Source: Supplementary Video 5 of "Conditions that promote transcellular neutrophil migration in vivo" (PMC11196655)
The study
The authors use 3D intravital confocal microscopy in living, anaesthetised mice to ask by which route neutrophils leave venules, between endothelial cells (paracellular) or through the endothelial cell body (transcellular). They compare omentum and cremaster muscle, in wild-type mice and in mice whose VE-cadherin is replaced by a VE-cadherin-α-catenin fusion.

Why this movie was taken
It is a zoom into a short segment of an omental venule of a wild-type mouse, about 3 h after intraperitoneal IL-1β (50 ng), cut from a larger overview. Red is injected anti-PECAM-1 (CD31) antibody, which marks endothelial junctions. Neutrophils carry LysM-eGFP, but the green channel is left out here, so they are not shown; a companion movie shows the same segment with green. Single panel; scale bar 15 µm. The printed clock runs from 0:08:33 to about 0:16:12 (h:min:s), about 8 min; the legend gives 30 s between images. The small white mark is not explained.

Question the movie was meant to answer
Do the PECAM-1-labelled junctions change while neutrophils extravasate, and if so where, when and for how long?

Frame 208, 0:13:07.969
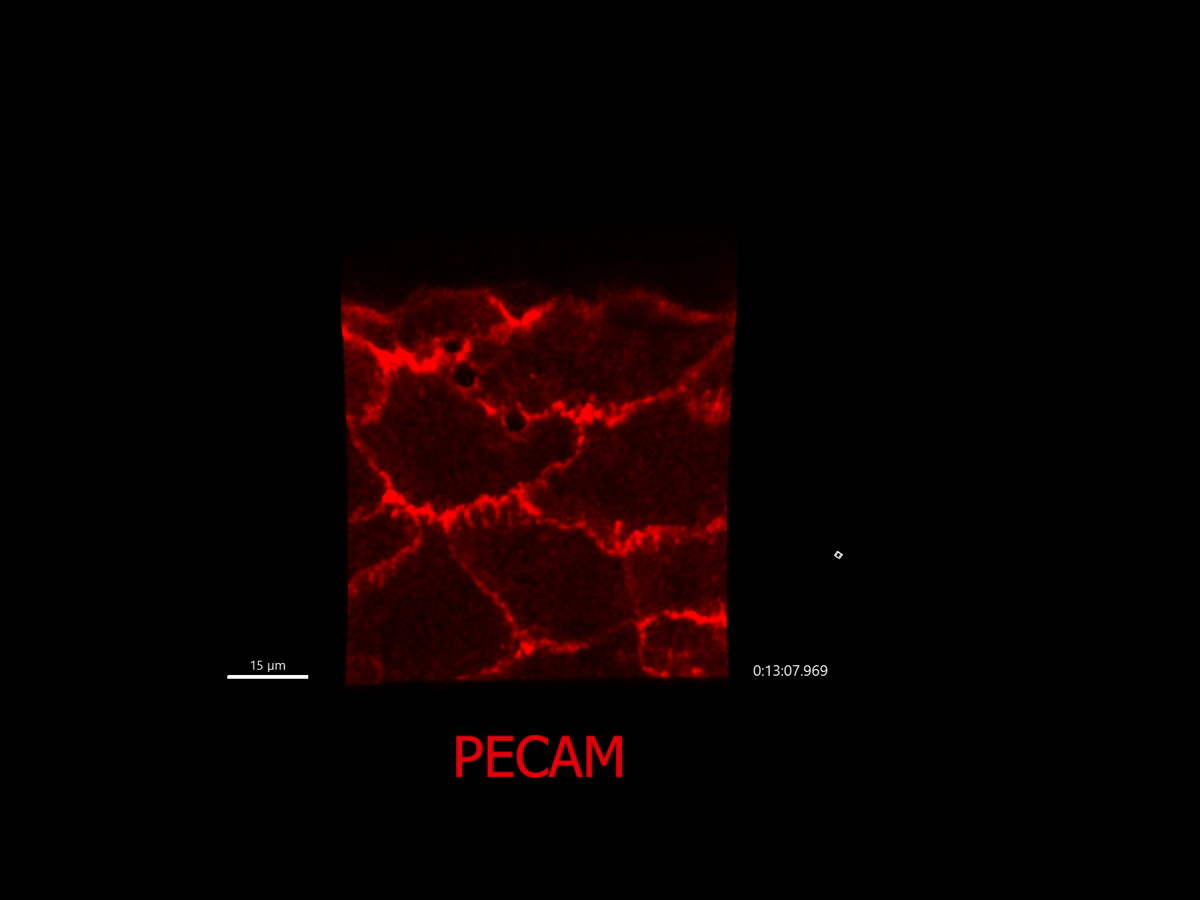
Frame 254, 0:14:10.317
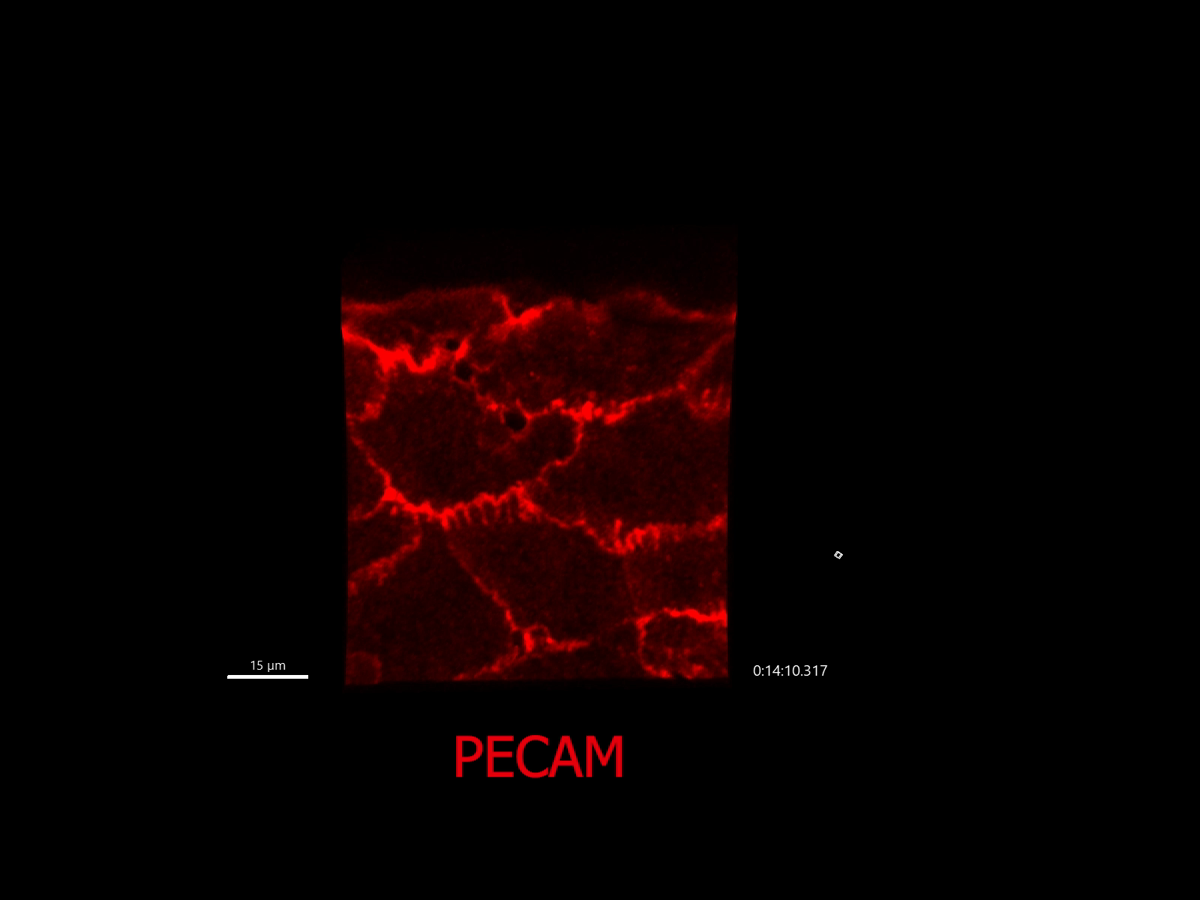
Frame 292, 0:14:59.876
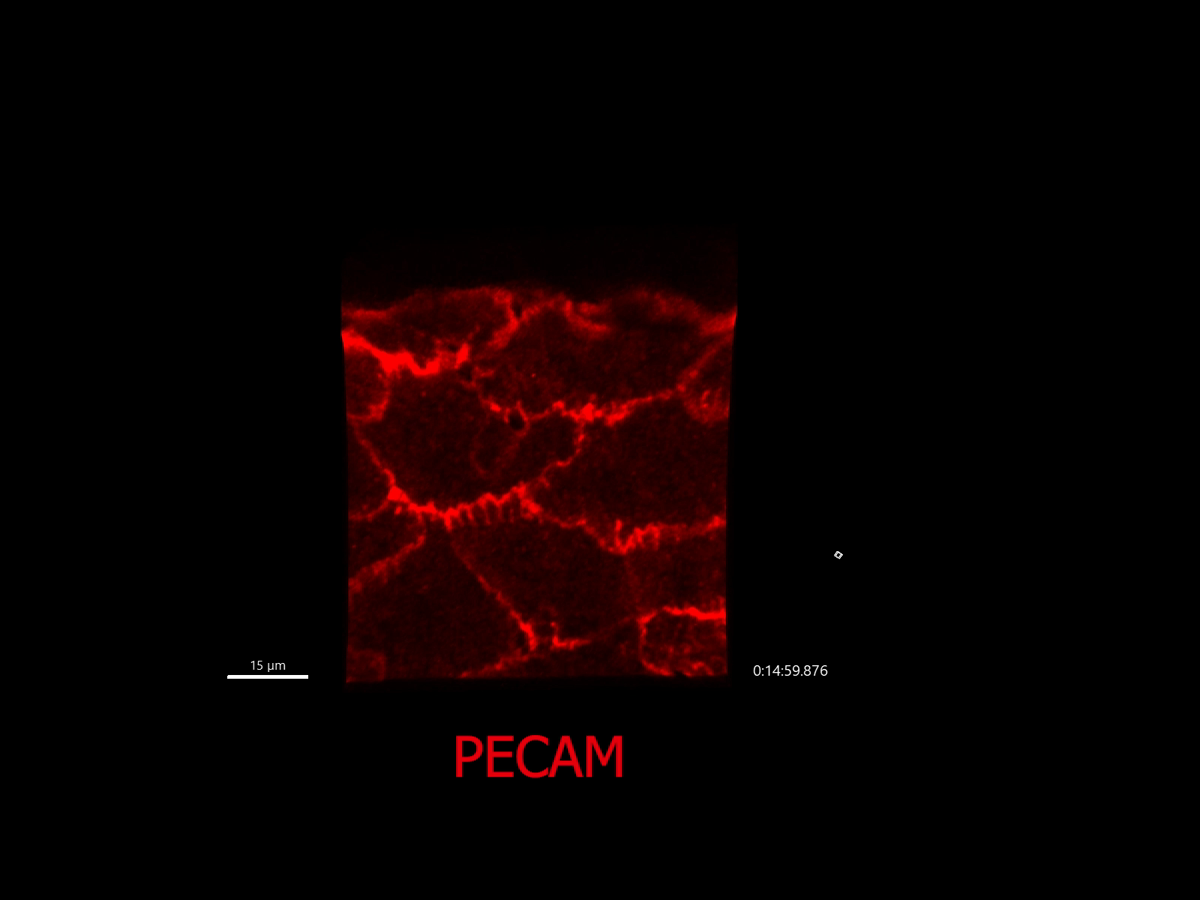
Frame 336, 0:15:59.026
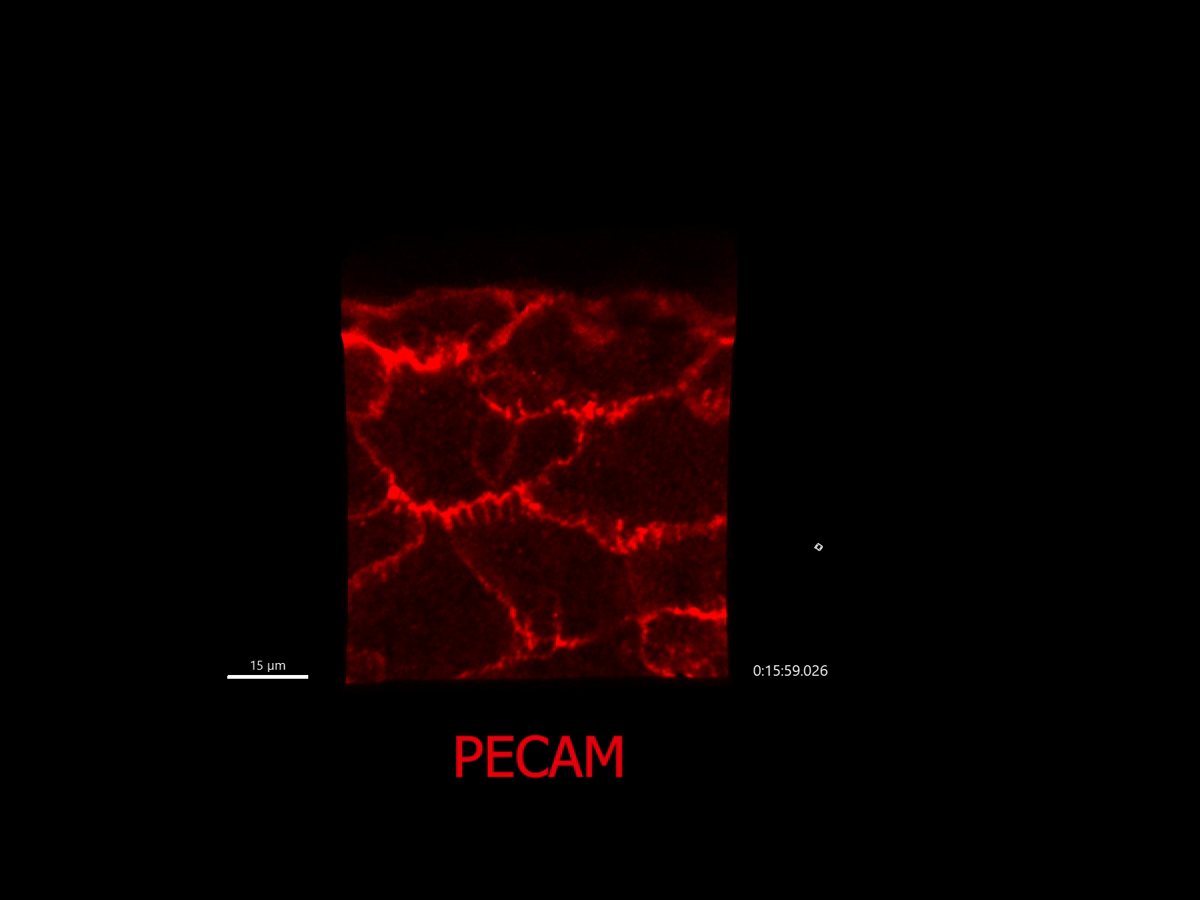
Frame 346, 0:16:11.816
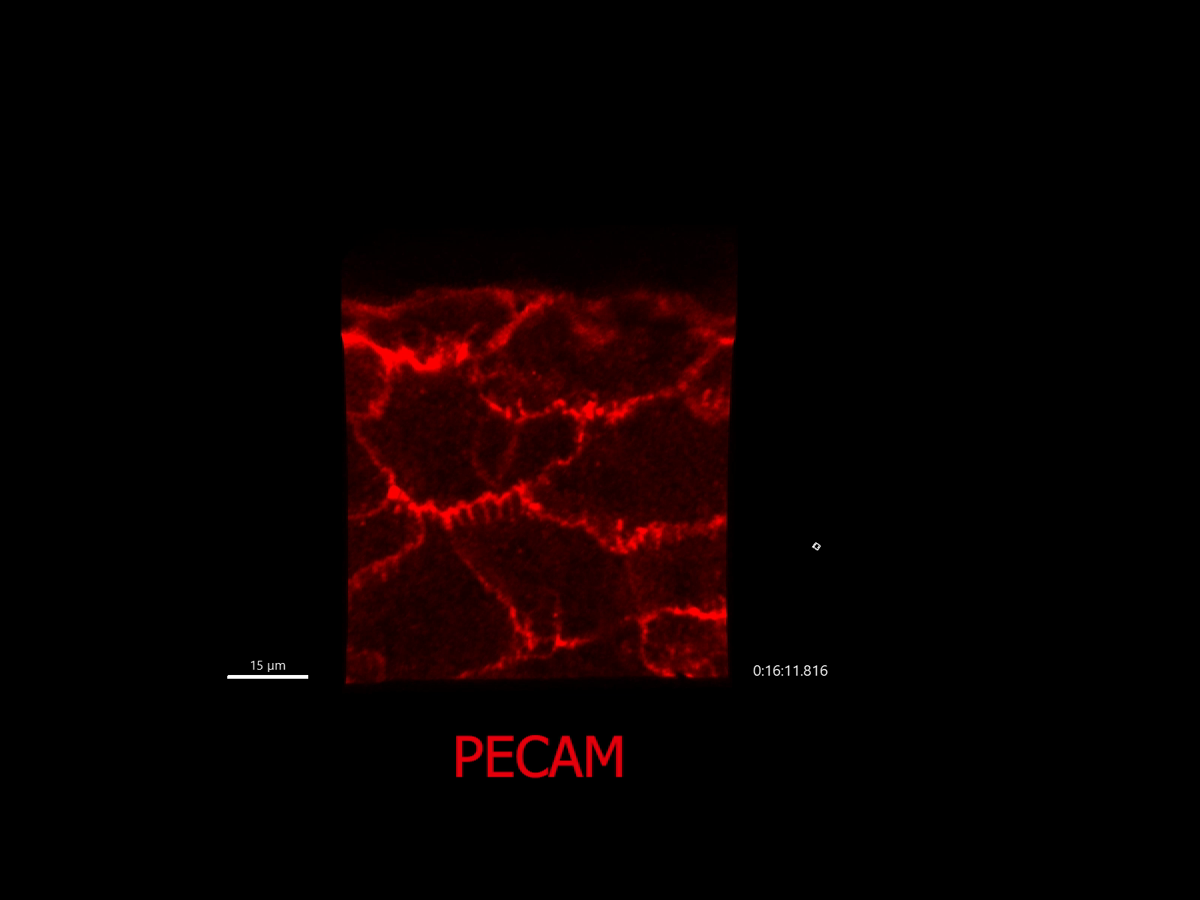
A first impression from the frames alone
A PECAM-1-outlined tongue grows from the third pore into one neighbour and outlasts the pore. Seen: a faint arc beyond the pore at frame 208 becomes a loop by 217, then a two-walled tapering tongue about 10-12 µm long by 292. It remains after the hole closes between frames 306 and 316. Its interior is about as bright as the ordinary cell surface, whereas the open pore is darker, so the tongue appears covered by endothelial membrane and is not a hole. Inference: it outlines a neutrophil under the endothelium, with walls made of draped membrane seen edge-on, or of junctional membrane dragged or recycled around the cell. Neutrophils also express PECAM-1, so injected antibody binding the neutrophil itself is an alternative. A PECAM-1 trace of this kind could report subendothelial position without a basement membrane label.

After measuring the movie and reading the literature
Vessel-wall stain outlines a neutrophil that slipped through
In one neutrophil exit followed closely, the stain for a vessel-wall junction protein drew a tongue-shaped outline around a neutrophil that had entered a gap, probably beneath one wall cell, and the outline lasted for minutes after the gap had shut.

When a neutrophil leaves a venule it passes the endothelium and then usually lingers between it and the basement membrane. The first reader saw the PECAM-1 stain draw a tongue beside the third pore and suggested that it marks a cell in that hidden space.

What could not be tested comes first: there are no depth sections, so 'under the endothelium' is inferred; and nothing here separates endothelial PECAM-1 from the neutrophil's own.

The tongue is real in this one event. The movie holds only 15 independent images. Before the event, signal along its final outline was close to its surroundings. From frame 216 the traced wall reads 59-67 against 41-42 for ordinary surface, and it deepens from about 7 to 13-14 µm. An automatic contrast confirms the last three images but misses the small early loops, which rest on the hand trace. The pore closes at frame 313; the outline remains, and in the overview it is still visible, smaller and shifted, near 19:50.

The companion movie gave the useful test. After registration (0.88) a dim, persistent GFP body fills the tongue and tapers with it. Brightness alone is weak evidence: 9% of shifted placements were as bright, because luminal cells overlap in projection. The interior is as red as ordinary surface while the pore is far darker, so it is not an open hole. PMC8437435 describes just such a course, across a junction and on beneath one neighbour.

Counts limit the claim. In the main movie 1 of 3 pores gave a clear outline. The one independent event, transcellular, shows a similar loop beside its pore that collapses after closure (by eye). One ring in that recording appeared for a single image with neither pore nor GFP cell, so a ring alone is not specific.

Whose PECAM-1? Among 180 detections of round GFP cells, repeats included, the median red rim was 0.66, favouring endothelial membrane, but two unexamined outliers reached 13.5 and 23.3. Redistribution during crossing, or delivery from recycling membrane, remains possible.

The paper prints the event: Fig. 2 shows the young loop at 13:19 and the full outline around a green cell at 16:31, with a similar ring in the transcellular row. The text read mentions only reversible opening or intact junctions. Known work covers PECAM-1 membrane around crossing leukocytes and sub-endothelial crawling in CD31-labelled venules.

Verdict: a sound observation, pictured but not remarked on in the text I read, and a new instance of known biology. What is left is its timing relative to pore closure, in one event.

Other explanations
(a) Antibody on the neutrophil's own PECAM-1, about 30% as main source; a contribution cannot be excluded. For: the rim follows the cell; neutrophils express PECAM-1 (established). Against: 180 automatic detections of round GFP cells (repeat sightings of the same cell included; side of wall unknown, probably mostly luminal) had a median rim contrast of 0.66; but SD was 4.15 and two reached 13.5 and 23.3, unexamined. Redistribution on the neutrophil during crossing would escape this test. (b) Junctional or recycling-compartment PECAM-1 moved around the leukocyte, about 30%, overlapping the endothelial reading. For: the loop starts at the junctional pore with a bright arc. Against: a similar loop follows transcellular entry (1 event), which does not exclude recycling membrane. (c) Endothelial flap, ventral lamellipodium or new junction without a neutrophil, about 8%. For: lasts minutes, starts at the junction. Against: a GFP body fills it; it moves and shrinks later. (d) Luminal cell or cup, about 10%. For: side not sectioned; in video 7 frame 80 a PECAM-1 ring appears for one image with no pore and no GFP cell beneath, so rings have other causes. Against: continuity with the pore and persistence while other cells came and went. (e) Drift, focus, bleaching, bleed-through or compression, below 2%: surface red stable at 41-42, outline present in six successive real images.

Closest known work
Nearest opened: PMC8437435 (passages): neutrophils cross at PECAM-1-positive junctional membrane protrusions and go on crawling underneath the protruding endothelial cell; PECAM-1 protrusions surround adherent neutrophils in cremaster. Same: entry under one neighbour, PECAM-1 membrane around the neutrophil. Differs: apical protrusions, fixed or cultured in the passages read, not an outline growing from a pore and outlasting it. PMC4737874 (opened, passages): PECAM-1 around the basolateral F-actin ring and in apical protrusions in both routes; pores close before or together with full breaching. Differs: no persistent tongue in the passages read. PMC6303217 (opened, passages): CD31-labelled intravital imaging of transient entry pores and sub-endothelial neutrophil crawling. Differs: CD31 outline of the subendothelial cell not mentioned in the passages read. Not opened, abstract opening only: PMC2250804, endothelial domes encapsulate neutrophils in both routes; PMC8167051, neutrophils crawling beneath endothelium. What is left as new: only the timing of an in vivo PECAM-1 outline relative to pore closure, in one event, already pictured in Fig. 2.

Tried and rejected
Two registrations of video 4 to the main movie failed (wrong tile position) and were discarded; the third reached 0.88. Scaled-contour contrast failed for small loops next to the junction and was used only for late images. GFP brightness alone was not decisive (9% of shifted placements as bright). Videos 6/7 were registered (0.84), but the GFP there is crowded and was judged by eye, not measured. Other loop-like shapes in video 3 were not matched to pores or GFP and are not counted. The outlier rims were not examined. The first two pores left only mottled texture.

